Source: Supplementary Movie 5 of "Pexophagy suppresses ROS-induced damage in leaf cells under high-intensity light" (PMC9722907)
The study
The authors use Arabidopsis thaliana plants, wild type and autophagy-deficient mutants, to ask how leaf cells deal with peroxisomes under different light intensities, and what autophagy proteins such as ATG18a do there.

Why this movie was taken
It is the wild-type member of a set that also films the atg2 and atg7 mutants. It shows a leaf cell adapted to normal white light (100 μmol m−2 s−1). Magenta is RFP-PTS1, a red fluorescent protein targeted to peroxisomes; green is ATG18a-GFP, a tagged autophagy protein that has a motif for binding the lipid PtdIns3P. The grey background appears to be the bright-field image. Single panel, confocal laser scanning microscopy, one frame every 5 s. The printed clock (min:s) runs from 00:00 to 02:10 in this file, although the legend says 200 s. Scale bar 10 µm.

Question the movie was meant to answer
Where is ATG18a-GFP relative to peroxisomes in a wild-type cell, and does its distribution, or the position of the peroxisomes, change over time?

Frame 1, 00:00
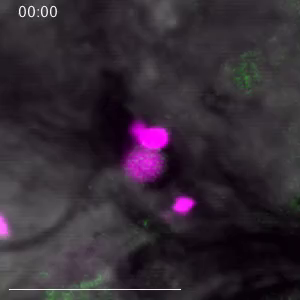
This leaf cell carries out part of photorespiration in its peroxisomes, single-membrane organelles that oxidise glycolate passed on from chloroplasts and break down the H2O2 this releases. Import of RFP-PTS1 marks their matrix. Peroxisomes accumulate oxidative damage, and in other work plant cells remove worn ones by pexophagy [PMC3986517]. ATG18a normally exchanges between the cytosol and PtdIns3P-bearing membranes, where with ATG2 it helps the phagophore expand; ATG7 acts in the ATG8 lipidation pathway. With both intact here, the test is whether ATG18a settles on peroxisomes, and whether those peroxisomes stay put or keep travelling, as healthy ones usually do along actin.

At the start, several peroxisomes about 1–2 µm across are strongly filled with RFP. Two or three touch in a small cluster, including a rounder, dimmer body of roughly 2 µm, which may hold less imported RFP or lie partly out of focus. ATG18a-GFP forms no clear cap or ring on any of them, but a weak speckle covers the dim body. It is several times stronger than the signal on the brighter peroxisome touching it, so RFP bleed-through does not explain it; a little ATG18a may already sit there. One tiny ATG18a spot lies a couple of micrometres from the lone peroxisome, possibly an autophagic structure; the diffuse patches farther away are probably cytosolic protein or chloroplast background. One frame cannot show motility.

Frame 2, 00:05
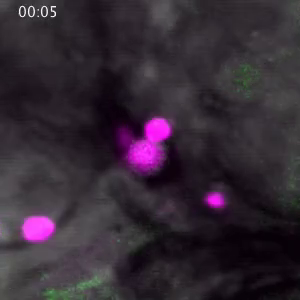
The cell is moving some of its peroxisomes while holding others nearly in place, as expected if only some are being carried by myosin on actin, though actin is not labelled here. If identities hold across the 5 s gap, the lone peroxisome has travelled nearly 2 µm away from the cluster, about 0.4 µm/s, and another has come about 2 µm or more into view from the edge. Both head roughly the same way, so a common stream could carry them, but the cluster between them barely follows, which argues against drift of the whole leaf.

The bright peroxisome of the cluster and its larger, dimmer partner shift together by only about 0.5 µm and still touch, so they may be tethered or simply share a pocket of cytoplasm. The small third body has separated and faded, probably leaving the focal plane. The dimmer partner now looks brighter, which favours focus over poor RFP import.

The weak ATG18a-GFP speckle remains on the dimmer partner, without a cap or ring; the travelling peroxisomes carry none that can be seen. The small ATG18a spot has gone from its former place, having moved, left focus or dispersed, while the diffuse patches stay put.

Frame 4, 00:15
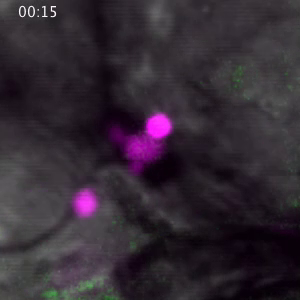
The cell keeps its free peroxisomes travelling while the cluster stays nearly fixed. The peroxisome that entered from the edge, if it is the same one throughout, moves about 2 µm, then turns and covers roughly 3 µm more toward the cluster, about 0.4–0.6 µm/s. Such a turn suits a switch between actin tracks or a shift in cytoplasmic streaming better than diffusion. The lone peroxisome on the other side has left view, perhaps past the edge, where a bright one briefly appeared.

In the cluster, the bright peroxisome moves only about 0.2 µm. Its partner dims again, most simply by a focus change, and a small RFP extension reshapes along its lower side; this could be a membrane protrusion (peroxule) or another peroxisome behind it. Tethering therefore remains possible.

The weak ATG18a-GFP speckle on the partner dims by more than half together with its RFP, so leaving focus explains the loss better than release of ATG18a. The bright peroxisome, equally slow, shows no cap, so staying put alone does not imply recruitment. A diffuse ATG18a patch away from them comes and goes within seconds, probably cytoplasm passing through focus.

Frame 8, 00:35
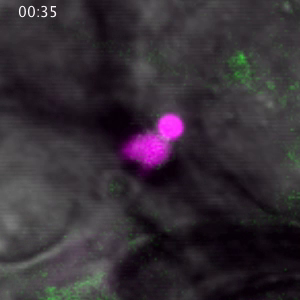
The cell keeps the touching pair in place while other peroxisomes pass through. The travelling one moves about 1 µm nearer the cluster, dims and elongates, then is gone by 00:25, most likely carried out of the focal plane. A small body beside the dim partner sharpens into a separate round peroxisome by 00:25, then fades or merges from view, so at least that part of the cluster was a neighbour rather than a peroxule.

The bright peroxisome swings back and forth by roughly 0.7 µm yet keeps touching its partner, which barely moves. Such confined motion fits tethering or a tight cytoplasmic pocket; contact with a chloroplast is possible but not shown.

The partner brightens abruptly by 00:35, again too fast for RFP import, and the weak ATG18a-GFP speckle returns on it at the same moment, to about its level at the start. This fits ATG18a already present on the organelle coming back into focus. The signal is strongest where the partner meets the bright peroxisome, but the distant ATG18a patches brighten too and the cytoplasm on that side is brighter in transmitted light, so local recruitment at the contact is uncertain. No distinct cap or ring has formed.

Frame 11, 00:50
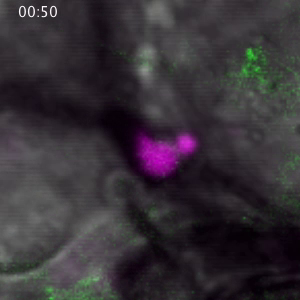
The cell keeps the two peroxisomes in contact while they creep together in the same direction. The smaller one moves a little over 1 µm in 15 s and its partner about half that, so the smaller pivots around the partner. Travelling together suits adhesion or a shared pocket of moving cytoplasm; this is under 0.1 µm/s, well below the earlier free peroxisomes, so fast myosin-driven transport is unlikely. Nearby refractile bodies and an ATG18a patch also shift, so slow cytoplasmic or tissue movement may contribute.

The smaller peroxisome stays bright until 00:45, then dims and looks smaller at 00:50, more likely by leaving focus than by losing RFP. The partner's RFP outline changes, its lower tail giving way to an upper lobe, which could be a peroxule or another peroxisome behind it.

ATG18a-GFP speckle on the partner falls by about half as its RFP also dims, so focus again explains the change; it neither supports nor excludes slow recruitment. The brightest ATG18a remains in a patch several micrometres away, without RFP-PTS1.

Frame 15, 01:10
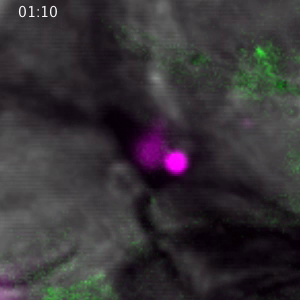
The cell turns the touching peroxisomes about each other without parting them. The smaller one swings by nearly 50° from one side of its partner to the other, shifting about 1 µm in 20 s, mostly after 00:55, while the distance between their centres barely changes. The partner's RFP lobe swings the same way by a similar angle, as if the group rotates as a unit. This strengthens the case for adhesion, with the cytoplasm probably supplying the push, although a tight pocket remains possible.

The smaller peroxisome brightens as its partner dims, most simply because the pair tilts through the focal plane. RFP passing between them is unlikely, given earlier reversible flicker. Elsewhere, a peroxisome appears at the edge by 01:00 and has largely left by 01:10, so transport continues.

ATG18a-GFP speckle on the partner fades almost to nothing as the partner leaves focus, so its absence says little about recruitment. The smaller peroxisome is now sharply focused and shows almost no ATG18a-GFP, which suggests that the earlier speckle belonged to the partner. The distant ATG18a patch keeps a compact bright spot and spreads diffusely, without clear RFP-PTS1; an autophagic structure there is only a guess.

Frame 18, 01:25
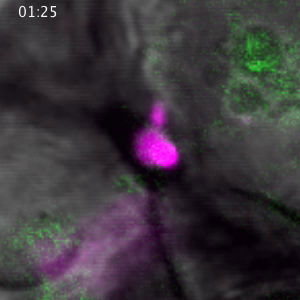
The cell still holds the pair together, and the two peroxisomes now overlap more. The smaller one shifts by about half a micrometre between frames, and the distance between their centres falls by roughly a third by 01:25. Stacking in depth as the pair tilts would explain this; fusion is not shown. The partner regains RFP brightness between 01:15 and 01:25, again consistent with refocusing.

The partner's lobe sharpens into a narrow body about 1.5 µm long, joined by a thin neck or merely touching. It may be a peroxule, a dividing peroxisome or a neighbour.

A broad, diffuse haze in the RFP channel spreads from the edge toward the cluster after 01:15. It is too large for one peroxisome, so out-of-focus peroxisomes or autofluorescence is likelier.

ATG18a speckle returns faintly on the brightening partner, without a cap. The distant patch resolves into a rounded body, possibly a chloroplast or cytoplasm around an organelle, making an autophagic structure there less convincing.

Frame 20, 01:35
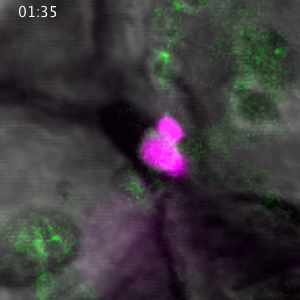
The cell now shows ATG18a-GFP as a partial ring around the large peroxisome. At 01:30 that organelle is dim and carries little ATG18a; by 01:35 its RFP is bright again and ATG18a outlines it as a circle about 2 µm across, strongest on the sides facing its neighbours and weakest on the opposite side. ATG18a may be binding PtdIns3P on the peroxisome or on a phagophore against it. The sudden appearance coincides with refocusing, so the ring may have formed somewhat earlier.

The cluster looks like three separate peroxisomes in contact. The narrow lobe becomes a bright oval RFP-PTS1 body by 01:30 while the large partner beneath it dims; by 01:35 the smaller peroxisome blurs instead. Such independent changes make a peroxule unlikely and favour a neighbouring peroxisome, though recent division cannot be excluded. The oval one moves nearly 1 µm, partly over the partner, and shows no ring of its own.

The RFP haze shifts, then fades, as expected if out-of-focus peroxisomes passed by. ATG18a also brightens around a small rounded body a few micrometres away, without RFP-PTS1; it could be a phagophore or cytoplasm rimming an organelle. Other signal lies within a larger, probably chloroplast-like body, where autofluorescence may contribute.

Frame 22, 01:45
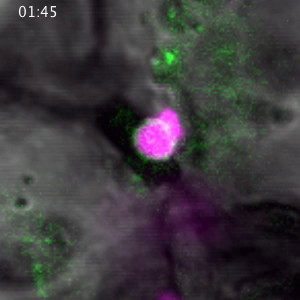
The cell closes the ATG18a-GFP ring around the large peroxisome. By 01:40 ATG18a outlines the whole organelle, and by 01:45 the ring is clearly brighter on every side, about 2.1 µm across and just outside the edge of the RFP-filled matrix. The RFP edge hardly changes over these 10 s, so refocusing alone explains the rise poorly and ATG18a is probably accumulating. Its brightest parts now rival or exceed the brightest transmitted-light halos elsewhere, so refraction is an unlikely source. The coat could lie on the peroxisome membrane or on a phagophore wrapped around it; the resolution cannot separate them.

The large peroxisome stays pressed against its oval neighbour, which has no ring, so recruitment looks selective. The smaller peroxisome that had touched it since the start disappears from its flank by 01:40, leaving only a faint edge. It has probably slipped behind or out of focus; release is possible, destruction within 5 s is not. The cluster shifts by roughly half a micrometre or slightly more.

The ATG18a outline of the small rounded body becomes one compact spot, still micrometres from the cluster and without RFP. Elsewhere transport continues: small refractile organelles move unequally, and another peroxisome enters at the edge by 01:45.

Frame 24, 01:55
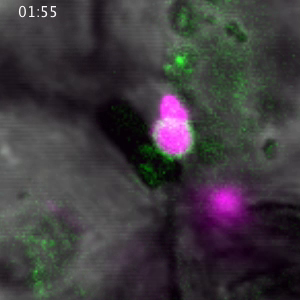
The cell now holds ATG18a in a complete ring around the large peroxisome. The ring strengthens a little more by 01:50 and then keeps its level at 01:55, at about twice its contrast when it first appeared, which suggests that recruitment is slowing. ATG18a lies just outside the RFP-filled matrix all the way round, and the ring follows the organelle as it moves about 1 µm, so it belongs to this peroxisome rather than to cytoplasm passing by. The equally bright oval neighbour has no comparable ring, which argues against RFP bleed-through and supports selectivity. ATG18a is probably binding PtdIns3P on the peroxisome membrane or on a phagophore enclosing it; a closed ring in one optical plane does not show that a membrane has sealed around the organelle.

The oval peroxisome slides off its partner until they sit nearly end to end, still touching and outside the ring. The separate ATG18a spot shifts the same way by about half a micrometre, so bulk movement probably contributes. Weaker granular ATG18a signal gathers in the dark, probably chloroplast-like body beside the ring; some of it may be autofluorescence.

Elsewhere, RFP haze condenses into a rounder peroxisome, likely rising toward focus, without visible ATG18a.

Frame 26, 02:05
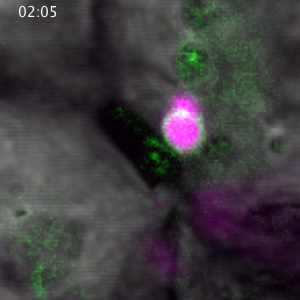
The cell keeps the ATG18a ring closed around the large peroxisome at an unchanged overall level, so recruitment appears to have reached a plateau. ATG18a is now strongest where the oval neighbour touches, forming a thicker cap within the ring. Where the ring overlaps the glow of the RFP matrix the two signals mix, which hides the GFP in the merged image, but the GFP itself has not weakened since 01:55. The ring could be a phagophore wrapped closely around the organelle or ATG18a on the peroxisome's own membrane; neither sealing nor delivery to the vacuole is seen.

The oval peroxisome blurs and shortens, probably tilting behind its partner, and still has no ring. The ringed peroxisome and the RFP-free ATG18a spot shift the same way by about 0.7 µm, whereas the dark, probably chloroplast-like body beside them and the wall stay put, so local cytoplasmic flow fits better than tissue drift. The other peroxisome dissolves into haze by 02:05, most likely leaving focus.

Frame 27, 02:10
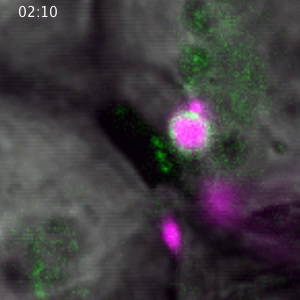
The cell still encloses the large peroxisome in a complete ATG18a-GFP ring as the film ends. The ring keeps about the same overall level, with a broad bright cap where the neighbour touches. ATG18a is probably binding PtdIns3P on this membrane or on a phagophore fitted against it. The cap could be a phagophore region richer in ATG18a, or extra signal where two surfaces overlap in depth. Whether a membrane has sealed is not shown.

The pair drifts together by under half a micrometre, still touching, while the neighbour shrinks to a small bright body, probably tilting out of focus. The separate RFP-free ATG18a spot dims, by dispersal or by leaving focus. Beside the wall, an elongated peroxisome sharpens within 5 s and another blurred one reappears, neither with visible ATG18a.

Overall, the film shows selective ATG18a accumulation around one slow, clustered peroxisome while others keep travelling. That organelle stayed within about 1 µm of its starting place until 01:30, then moved about 2 µm in the 35 s during which the ring was visible. The movement was shared by the nearby ATG18a spot, so it may be flow rather than directed delivery, and degradation is not seen.

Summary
This leaf cell carries its peroxisomes through moving cytoplasm, most likely by myosin on actin, while some stay together. Free peroxisomes crossed several micrometres at about 0.4–0.6 µm/s between 00:05 and 00:15, and others came and went until 02:10. One large peroxisome, about 2 µm across, behaved differently. It stayed in contact with one or two smaller ones, turning with them from 00:50 to 01:10, lost sight of one at 01:40, and kept the other to the end. It remained within about 1 µm of its start until 01:30, then moved about 2 µm by 02:10, partly with local cytoplasmic flow.

ATG18a-GFP was weakly present on this peroxisome at the start, rising and falling with its focus. A partial ring appeared at 01:35, strongest toward its neighbours, closed by 01:40 to 01:45, roughly doubled in contrast by 01:50 and then held steady to 02:10. ATG18a is probably binding PtdIns3P there, on the peroxisome or on a phagophore around it. Neither sealing of a membrane nor degradation was seen.

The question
ATG18a-GFP surrounds one large peroxisome by the end of the movie, while its touching neighbour and the peroxisome near the wall show no such ring. The remaining ATG18a lies away from RFP-PTS1, in diffuse patches and a few spots (00:35, 01:25, 01:45). Its distribution therefore changes: the ring builds between 01:35 and 01:50. Refocusing may explain its sudden appearance at 01:35 but poorly explains the later rise, because the RFP edge hardly changed. Peroxisome positions also change: free ones travel, and the ringed one moved faster as and after the ring appeared than before. So nothing here shows that ATG18a immobilises it, and shared flow could account for its movement. In the companion atg2 film, lumpy ATG18a lies against and partly over a peroxisome aggregate without forming a ring; in the atg7 film, ATG18a accumulates strongly as a cup or cap covering most of one RFP body. A closed, thin ring is thus seen in the wild-type film, though one cell per genotype is little evidence.

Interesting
First, the large peroxisome kept company with smaller ones for over two minutes, and they turned as a group, yet only the large one gained a ring. This could mean physical tethering, perhaps after incomplete division, and selection of one member, possibly the most oxidised. In other work, peroxisomes aggregate in atg2, atg7 and atg18a mutants, and those in atg2 are highly oxidised [PMC3986517]. Moderately sure of lasting contact and selectivity, unsure of the cause. Fast z-stacks, a peroxisomal redox sensor and fission mutants such as drp3a or pex11 would test it.

Second, the ATG18a ring was strongest toward neighbouring peroxisomes, both when it first appeared (01:35) and at the end (02:10). A contact might concentrate PtdIns3P or seed a phagophore, but overlapping surfaces or cytosol in the gap could look the same. Low confidence. Free GFP, an ATG18a mutant unable to bind PtdIns3P, an independent PtdIns3P sensor and ATG8 co-imaging would separate these.

Third, ATG18a signal rimmed a small RFP-free body at 01:35, formed a compact spot by 01:45 and dimmed by 02:10. It may mark another autophagic cargo or an endosome; chloroplast autofluorescence could contribute. Low to moderate confidence. Spectral imaging with ATG8, chloroplast and endosome markers, plus correlative electron microscopy, would identify it.

